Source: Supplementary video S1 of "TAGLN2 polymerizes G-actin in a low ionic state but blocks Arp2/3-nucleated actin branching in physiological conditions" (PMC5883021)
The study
The authors work with purified proteins in a test-tube system, and separately with cultured cells, to ask how TAGLN2 acts on actin, both as single subunits (G-actin) and as filaments (F-actin), in low-salt (G-buffer) and high-salt (F-buffer) solutions.

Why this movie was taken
It is one of a set of four that compares actin with and without TAGLN2 in the two buffers. This one is actin alone, without TAGLN2, in low-salt buffer. There are no cells. Non-muscle actin (0.2 µM) carries the fluorescent dye Atto488, shown in grey, so brightness reports labelled actin. The coverglass is coated with NEM-treated myosin II. The paper mentions both TIRF and confocal microscopy for these time-lapses, so the exact microscope is unsure. Single panel with a round field of view; frames about 10 s apart, from 0 to about 19.5 min by the printed clock. Scale bar 2 µm.

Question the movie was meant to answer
What does labelled actin alone do in low-salt buffer over about 20 min, and do any structures appear or change?

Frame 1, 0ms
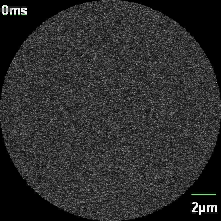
The system is purified non-muscle actin, with no cells and no TAGLN2, over glass coated with NEM-treated myosin II. Actin monomers can join end to end into helical filaments, but the first step is difficult: assemblies of two or three subunits fall apart easily, and only a larger nucleus grows readily. Other work shows that salt, especially potassium and magnesium, favours assembly by screening the repulsion between negatively charged monomers and by occupying their cation sites. Low-salt G-buffer lacks that help, so the critical concentration should lie far above the 0.2 µM used here. The NEM-myosin is a tether: it grips filaments without walking along them, so any filament that formed should be held near the glass. The movie therefore sets the baseline for asking whether TAGLN2 can make actin assemble where it normally would not.

At time zero the actin shows no visible assembly. Atto488-actin gives a fine, nearly even grain across the field, with no lines, bundles or lasting bright clusters that would mark filaments or aggregates. This fits dispersed G-actin, probably diffusing too fast to resolve singly. Much of the grain may be detector noise, so individual specks cannot be read as monomers, and very short oligomers cannot be excluded.

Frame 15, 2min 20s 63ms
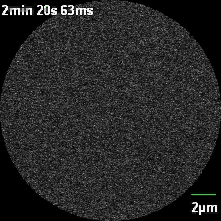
The actin still shows no visible assembly after 2 min 20 s: Atto488-actin remains an even grain, with no line, cluster or fixed spot building up. A few sharp points appear during the interval, but none stays in place or lengthens, so they do not behave like nuclei held by the NEM-myosin. Each is only about 0.08 µm wide, far narrower than light can image even one labelled molecule, so they are detector noise and not actin touching the glass. The grain is about 17% dimmer than at the start, but evenly so, which does not show actin being lost.

This fits monomers whose chance contacts fall apart before a stable nucleus forms, but it is weak evidence so far. Using rates measured elsewhere in polymerising salt, a filament at 0.2 µM actin would gain only about one subunit per second at its fast-growing end, or roughly 0.3 to 0.4 µm in this time, close to the resolution limit. The later minutes will therefore be the stronger test of whether low salt really prevents assembly.

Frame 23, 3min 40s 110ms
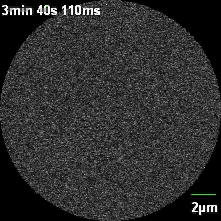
The actin still shows no visible assembly at 3 min 40 s, so its monomers appear to remain dispersed. The Atto488-actin grain dims by about 14% to 3 min, then brightens by about 40% everywhere in 40 s, which only returns it to its level at time zero. Polymerisation should instead gather label into lines or fixed spots on the NEM-myosin, and none appears. The even rise more likely reflects focus or illumination change, although a thin, uniform layer of actin sticking to the glass is possible. Because the dimming reverses, it also gives no sign of lasting bleaching or actin loss.

A couple of sharp points at 3 min are gone 10 s later, too brief for a growing, tethered filament. The negative result now carries slightly more weight: at the salt-buffer rate used earlier, a filament started at time zero would be about 0.6 µm long, probably resolvable if well labelled and lying flat. Late nucleation or very short oligomers could still escape notice.

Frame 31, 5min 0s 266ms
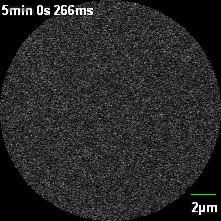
Actin still forms no visible assembly at 5 min, so its monomers probably remain dispersed. The Atto488-actin signal keeps its even grain, brightening slightly until about 4 min and then dimming by about a fifth across the whole field. This reversal weakens the earlier suggestion that a uniform layer of actin was sticking to the glass: a stably bound layer should have kept its signal, whereas focus or illumination drift could raise and lower it everywhere.

A few sharp points appear at 3 min 50 s, 4 min 30 s and 4 min 50 s, but none is still there in the later frames or extends into a line. Like the earlier ones they are too narrow to be images of actin, so they are noise and do not count against dispersed monomers. At the salt-buffer rate used before, a filament begun at time zero would now be about 0.8 µm long, so its absence argues more firmly against early nucleation, though not against later nucleation.

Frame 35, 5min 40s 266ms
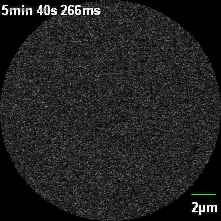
Actin again shows no visible assembly, and by 5 min 40 s its monomers still appear dispersed. The Atto488-actin grain stays even. Single sharp points at 5 min 10 s, 5 min 20 s and 5 min 30 s are each gone by the next frame, so no nucleus is seen to persist or lengthen on the NEM-myosin. The signal dims slightly everywhere, but within its earlier rise and fall, so this does not show actin being lost.

The continued absence fits more than slow nucleation. If 0.2 µM is well below the critical concentration in this buffer, as expected from other work, even a nucleus that formed by chance would lose subunits faster than it gained them, and waiting would not help. The movie cannot yet separate that from a long lag before nucleation. My salt-buffer growth estimates therefore test only whether actin behaves as it would in salt; growth here could be slower or absent.

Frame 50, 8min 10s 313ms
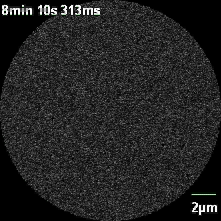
Actin still shows no visible assembly at 8 min 10 s, and its monomers probably remain dispersed. Atto488-actin keeps its even grain; sharp points at 6 min, 7 min and 7 min 20 s do not persist in the later frames or lengthen, so none behaves like a tethered nucleus. At the salt-buffer rate used before, a filament begun at time zero would now be about 1.2 µm long, and one begun by about 4 min would be about 0.6 µm. The test therefore now covers nucleation delayed by several minutes, if growth were that fast.

The blank field also bears on the coating. In other work, myosin heads can drive G-actin to polymerise in low salt, especially without ATP. Here the NEM-myosin causes no visible assembly, so it appears to act only as a potential tether. Short oligomers on it could still go unseen.

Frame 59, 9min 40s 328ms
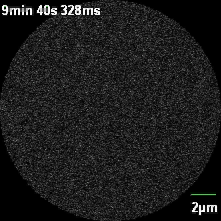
Actin still shows no visible assembly at 9 min 40 s, about halfway through the movie, so its monomers probably remain dispersed. Single sharp points at 8 min 40 s and 9 min 20 s lie at different places and do not persist, so neither behaves like a nucleus growing on the NEM-myosin.

The brightness changes now look mainly instrumental. At 9 min 10 s the Atto488-actin signal jumps across one straight boundary spanning the field, brightens throughout by 9 min 20 s, then dims again by 9 min 40 s. Diffusing or binding actin could not form such an edge; a sudden illumination, detector or focus change during line-by-line acquisition could. This corrects my emphasis on slow drift: at least some changes are abrupt. It also suggests, without proving, confocal scanning, in which case free monomers in solution could contribute to the even signal. Overall brightness therefore cannot measure assembly here; only persistent, localised label can, and none appears.

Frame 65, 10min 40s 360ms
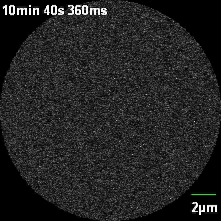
Actin shows no lasting assembly by 10 min 40 s, so its monomers probably remain dispersed. Sharp points at 9 min 50 s and 10 min 20 s are not kept in the following frames. At 10 min 40 s, several scattered points appear together while the whole Atto488-actin field brightens by about a quarter. They do not line up into a filament, and each is too narrow to be an optical image of even one labelled molecule, so they are noise and not small oligomers caught by the NEM-myosin. Oligomers dimmer than the grain could still be present unseen.

At the salt-buffer rate used before, a filament begun at time zero would now be about 1.6 µm long, nearly the scale bar, and none is seen. This continues to fit actin held below its critical concentration in low salt, but a very long nucleation lag would look the same.

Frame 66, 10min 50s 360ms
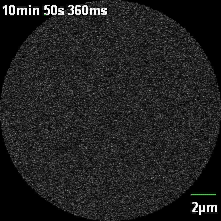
Actin still shows no lasting assembly at 10 min 50 s, and the scattered points seen 10 s earlier do not behave like nuclei. Nearly all are gone, and new faint specks lie elsewhere in the Atto488-actin grain. One weak speck lies close to where a brighter point was, but it is no stronger than the surrounding grain, so a chance match is likely. The whole field has dimmed again by about 9% as the points faded.

This supports reading the points as noise. In other work, NEM-treated myosin holds filamentous actin tightly even when ATP is present, so an oligomer captured there should usually stay for more than one frame, unless it fell apart or its dye bleached. The picture is still of actin that stays dispersed in low salt.

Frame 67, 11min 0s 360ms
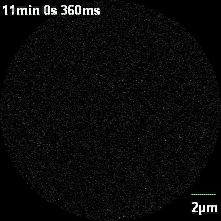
Actin still shows no visible assembly at 11 min, although the Atto488-actin signal drops by about three quarters across the whole field in 10 s. Polymerisation or filament breakdown is an unlikely cause: both would redistribute labelled actin locally, and no line or cluster existed beforehand to fall apart. Bleaching is also a poor fit. Free monomers, at diffusion rates measured elsewhere, would cross a field this size in about a second and replace bleached neighbours. The grain weakens with the square root of the signal, as counting fewer photons would make it do, so less light truly reached the detector. A loss of illumination, or a focal plane that slipped away from the labelled solution, fits; the movie cannot tell which.

A few faint points stand out from the dimmer grain, but they match nothing bright in the previous frame, so they give no evidence of actin held by NEM-myosin. The darker background reveals no hidden filament, but with so little light this frame is a weaker test for faint, short ones. Dispersed monomers remain the most likely state.

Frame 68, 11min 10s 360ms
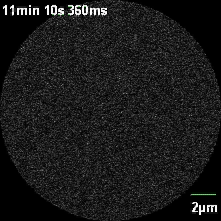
Actin still shows no lasting assembly at 11 min 10 s. The Atto488-actin signal recovers to about four fifths of its earlier level across the whole field within one frame, so the dimming at 11 min was a brief fault in illumination or focus and not a loss of actin. Monomers probably stayed dispersed throughout.

A faint patch and a short streak, each roughly half a micrometre long, stand out weakly from the grain in separate places, neither clearly stronger than the brightest chance feature in other blank frames. Neither is evident in the previous frame, although that frame was dim enough to hide them. At the salt-buffer rate used before, a filament would gain only about 0.03 µm in 10 s, so neither could have grown from nothing in this interval. Chance grain is most likely; a short filament landing on the NEM-myosin is possible, but should then stay in place in later frames.

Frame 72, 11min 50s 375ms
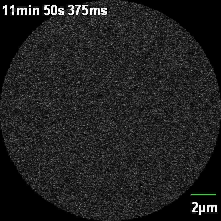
Actin still shows no lasting assembly at 11 min 50 s, and the faint patch and streak seen at 11 min 10 s fail the test set for them: neither is evident 10 s later or afterwards. A filament half a micrometre long would hold roughly 180 subunits. At end-loss rates measured elsewhere, about one to several per second, it would need tens of seconds to minutes to fall apart, even in actin well below its critical concentration. Disappearance within 10 s therefore favours chance grain or encoding, although a filament that detached from the NEM-myosin and drifted away cannot be excluded.

Sharp points at 11 min 20 s and 11 min 40 s are likewise gone by the next frame, so no nucleus is seen to persist. The Atto488-actin grain brightens slightly everywhere toward the end, without gathering locally, so it gives no sign of polymerisation. Monomers probably remain dispersed.

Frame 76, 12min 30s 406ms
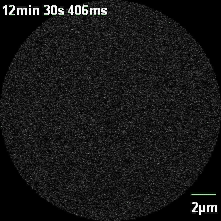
Actin still shows no visible assembly at 12 min 30 s, and its monomers probably remain dispersed. A sharp point at 12 min is gone 10 s later, so again no nucleus is seen to persist or lengthen on the NEM-myosin. At the salt-buffer rate used before, a filament begun at time zero would now be about 1.9 µm long, close to the scale bar. Part of the block may lie in the monomer itself: G-buffers usually supply calcium and ATP, and other work shows that calcium-bound actin nucleates more slowly than magnesium-bound actin.

The Atto488-actin signal dims by about a quarter across the whole field at 12 min 30 s without gathering anywhere, so this is not a sign of assembly. As at 11 min, the grain weakens in the way that fewer photons would produce, so illumination or focus has changed and the actin need not have.

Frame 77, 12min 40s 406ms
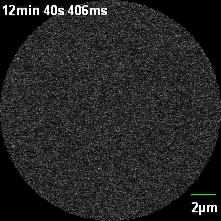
Actin still shows no visible assembly at 12 min 40 s, and its monomers probably remain dispersed. The Atto488-actin signal rises by about 70% across the whole field within 10 s, more than reversing the dimming at 12 min 30 s, so neither change shows actin being lost or recruited to the glass. Filament growth would instead concentrate label along lines on the NEM-myosin, and the grain stays even. Focus or illumination remains the likeliest cause.

A few points stand out, two near one edge of the field and one well away from them. They are widely separated, form no line, appear with the general brightening and are no stronger than the grain produces in other blank frames, so noise explains them. Only a point that stays in place and lengthens would suggest a nucleus.

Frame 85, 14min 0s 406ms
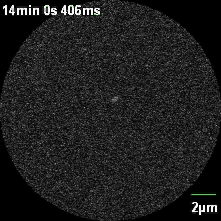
Actin gives its first credible localized structure here: a compact, slightly elongated Atto488-actin patch about half a micrometre long. It is absent at 13 min 10 s, present at 13 min 20 s and still in place at 14 min. Unlike the earlier points, it persists through bright and dim frames, so chance grain is unlikely.

Its sudden appearance argues against local growth from a new nucleus, since even the salt-buffer rate would add only about 0.03 µm in 10 s. More probably a preformed aggregate or short filament drifted in and was caught by the NEM-myosin or stuck to the glass; the movie cannot tell which. The patch does not lengthen. It weakens, brightens and weakens again, partly in step with the whole field, so focus or illumination changes, or a loosely attached object wobbling, are likelier than subunit gain and loss. Elsewhere actin stays evenly grained, apart from a faint streak at 13 min 50 s that is not evident at 14 min, so most monomers probably remain dispersed.

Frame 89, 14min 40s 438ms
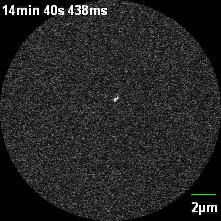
The actin patch stays anchored through 14 min 40 s without lengthening, so it behaves like a captured object rather than a growing nucleus. It has now lasted about 80 s in nearly the same place, held by the NEM-myosin or stuck to the glass. Its Atto488-actin signal alternates between a faint, spread form (14 min and 14 min 30 s) and a sharper, brighter one (14 min 20 s, the strongest so far, and again now). The faint forms come when the whole field is dim. The dimmest-field forms are also wider, about 0.31 to 0.35 µm against 0.25 to 0.29 µm when bright. Illumination alone could not widen the object, so a shifting focal plane fits best; wobbling on a loose attachment is possible, but most of the apparent changes in tilt are no larger than grain would give a fixed object this small.

A single bare filament well below its critical concentration might have lost about 0.4 µm by now, at the roughly two subunits per second measured for both ends together on NEM-myosin in salt (PMC4375888). Persistence therefore hints at an aggregate, a small bundle or a stabilised filament, but loss rates in low salt may differ and the size is near the resolution limit. The remaining actin shows no lasting structure and probably stays monomeric.

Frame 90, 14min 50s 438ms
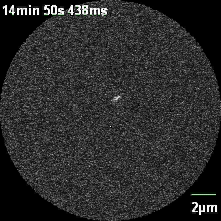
The actin patch stays anchored and shows no growth beyond what noise can produce. Within 10 s its sharp, compact Atto488-actin signal becomes a thinner-looking streak with a faint fringe beside it, its centre shifted by only about 0.1 µm. The streak seems to lie at a shallower angle and its apparent length rises by about 0.1 µm, but grain alone would give a fixed object of this size similar differences from one frame to the next. Real elongation of 0.1 µm would need nearly 40 added subunits, several times the salt-buffer rate used before. A small focus change or an object settling flatter against the glass could produce it without any subunit exchange.

The field brightens by about 17% as the patch loses some peak brightness, so its signal no longer simply follows the field as it did up to 14 min 40 s. The fringe could be a second strand in a small bundle, but grain or encoding could mimic it. A new point about 2 µm away is too sharp for an optical image of actin and is noise. Elsewhere the actin probably remains monomeric.

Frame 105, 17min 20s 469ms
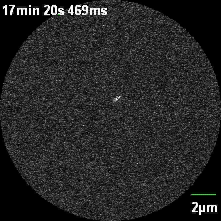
The actin patch remains a single anchored object that neither grows nor clearly shrinks. Its Atto488-actin signal fades at 15 min 20 s, is sharp again 10 s later and stays clear until 16 min 30 s. It then fades and spreads over 20 s, is not evident at 17 min, and returns in the same place at 17 min 10 s, with a similar length by 17 min 20 s. Disassembly and regrowth that fast is implausible, so the object probably moved out of focus, by wobbling on its attachment or through focus drift. It blurs as it fades, which fits. The surrounding signal is high when the patch is lost and lower at 17 min 20 s, but the patch is also sharp in several bright frames, so neither rises or falls reliably with the other. Its first appearance at 13 min 20 s is less easily explained as a return to focus: the field was equally bright 10 s earlier, and no trace of the object is found there in the preceding 13 min. Arrival from solution is likelier.

Over 4 min, salt-buffer growth would have added about 0.6 µm, while end loss well below the critical concentration could have consumed a single filament. Stability therefore favours an aggregate, or a filament stabilised by NEM-myosin. Elsewhere no lasting structure appears, so most actin probably stays monomeric.

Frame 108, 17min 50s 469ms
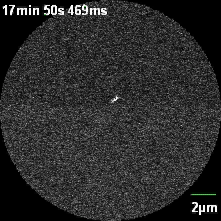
The anchored actin object keeps changing shape faster than subunit exchange could reshape it, so it is probably turning or flexing on its attachment or moving through focus. Its Atto488-actin signal shrinks to a small, weaker spot at 17 min 30 s, becomes a compact, ring-like patch at 17 min 40 s, and is elongated and bright again at 17 min 50 s, always in nearly the same place.

A thin, faint tail now extends about 0.4 µm from one end. Growing it in 10 s would take roughly 150 subunits, over ten times the salt-buffer rate used before. A loose filament end swinging into focus is possible, but the tail must reappear to count as structure. The background also brightens across a straight edge passing close to the object, as at 9 min 10 s, so an abrupt shift during line-by-line acquisition could have distorted its outline. No other lasting structure appears, so most actin probably remains monomeric.

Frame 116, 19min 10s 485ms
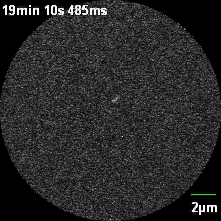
The anchored actin object still shows no growth, so it is probably a stable aggregate, small bundle or myosin-held filament that wobbles or drifts through focus. Its Atto488-actin signal shrinks to a weak spot at 18 min, blurs, partly sharpens at 18 min 20 s and blurs again. At 18 min 50 s it is compact and bright, with a total signal close to that of its first appearance, so most of its material is still there. It then weakens: it lies at a shallow angle at 19 min and is fainter and steeper 10 s later, always in nearly the same place. The faint tail seen at 17 min 50 s does not clearly reappear, so it does not count as growth. This weakening comes with little change in the field, so focus, dye bleaching or some loss of actin could each contribute.

In nearly 6 min, salt-buffer growth would have added about 0.9 µm; a filament begun at time zero would be about 3 µm long. No second lasting structure appears. Actin alone therefore shows no general assembly here, consistent with mostly dispersed monomers below their critical concentration, although slow nucleation and very short oligomers remain possible.

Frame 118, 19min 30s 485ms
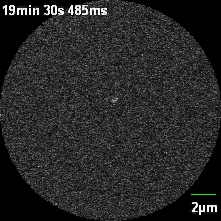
The anchored actin object ends the movie about as long as when it first appeared, roughly half a micrometre, so it shows no growth. Its Atto488-actin signal blurs into a weak spot at 19 min 20 s, then sharpens somewhat by 19 min 30 s in the same place, slightly hooked. Over this last half minute its total signal is only a little over half that at first appearance. Since it was nearly full strength at 18 min 50 s, focus is a likelier cause than steady subunit loss, but bleaching or some loss cannot be excluded. The hook is too small to separate from grain, so it cannot tell an aggregate from a short filament.

Elsewhere actin stays evenly grained; a sharp point at 19 min 10 s is gone 10 s later. In this field, 0.2 µM actin alone in low salt therefore makes no visible filament network in 19.5 min, probably remaining mostly monomeric. In other work the critical concentration was about 109 µM in G-buffer and 0.3 µM in salt (PMC5075782), which favours a thermodynamic block over mere slow nucleation, although the movie itself cannot separate them. This is the baseline for TAGLN2.

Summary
Actin monomers join into filaments only after a small, unstable nucleus forms, and a filament grows only if free actin exceeds the critical concentration. Other work shows that salt favours both steps, with a critical concentration of about 109 µM in G-buffer and 0.3 µM in salt (PMC5075782). Here 0.2 µM actin in low-salt buffer, with no TAGLN2, was therefore probably far below threshold, so chance contacts should fall apart. From 0 to 13 min 10 s, Atto488-actin stayed an even grain, and no point or streak persisted or lengthened; the sharp points were too narrow to be actin. Field-wide brightness changes, such as those at 9 min 10 s and 11 min, were real changes in collected light, from illumination or focus, and not assembly. At 13 min 20 s one actin object about half a micrometre long appeared and stayed in nearly the same place until 19 min 30 s, although it was not evident at 17 min. It changed sharpness and brightness without net growth and was weaker in the last half minute, so it was probably an anchored short filament, bundle or aggregate moving through focus. Most of the remaining actin probably stayed monomeric.

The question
Labelled actin alone forms no visible filament network in low salt over 19.5 min. One compact structure appears at 13 min 20 s and changes appearance, but does not lengthen overall. The movie answers clearly for visible assembly in this field: the frames at 0, 8 min 10 s and 11 min 10 s show only even grain, while those at 14 min 40 s and 19 min 30 s show the single object at similar length. The companion movies show that such growth would be seen. Actin alone in high salt has about eleven structures in its first frame, and its filaments lengthen at about 0.2 µm per minute, or roughly one subunit per second; with TAGLN2 in low salt, about six structures are present at the start and long filaments follow. The answer is only partial at the molecular level. Noise could hide short oligomers, one small field may not represent the sample, and the movie alone cannot separate a high critical concentration from very slow nucleation.

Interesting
1. The late object appears within 10 s at nearly full size, too fast for growth at 0.2 µM. A short filament or aggregate caught on the surface is likelier than one coming into focus, since the field was equally bright just before and no trace of the object is found there earlier. I am fairly confident that it did not grow there, but unsure of its origin. Ultracentrifuging the actin first, focus locking and faster imaging would test this.

2. The object may turn or flex while staying in place, perhaps held at one point on the NEM-myosin. Confidence is low: most apparent changes of tilt are what grain would give a fixed object, and only a few frames, such as 17 min 30 s, exceed that. Its fading with blur points mainly to focus. Imaging at video rate with fixed fiducial beads, with and without NEM-myosin, would help.

3. The object lasts about 6 min without visibly shortening, although a bare filament below its critical concentration should lose subunits. Bundling, aggregation or myosin stabilisation could protect it. Its brightness per length resembles short filaments in the companion movies, so it need not be a bundle, if imaging settings were alike. Confidence is moderate for stability and low for the cause. Dilution, labelled phalloidin (which favours filaments) and electron microscopy could distinguish these.

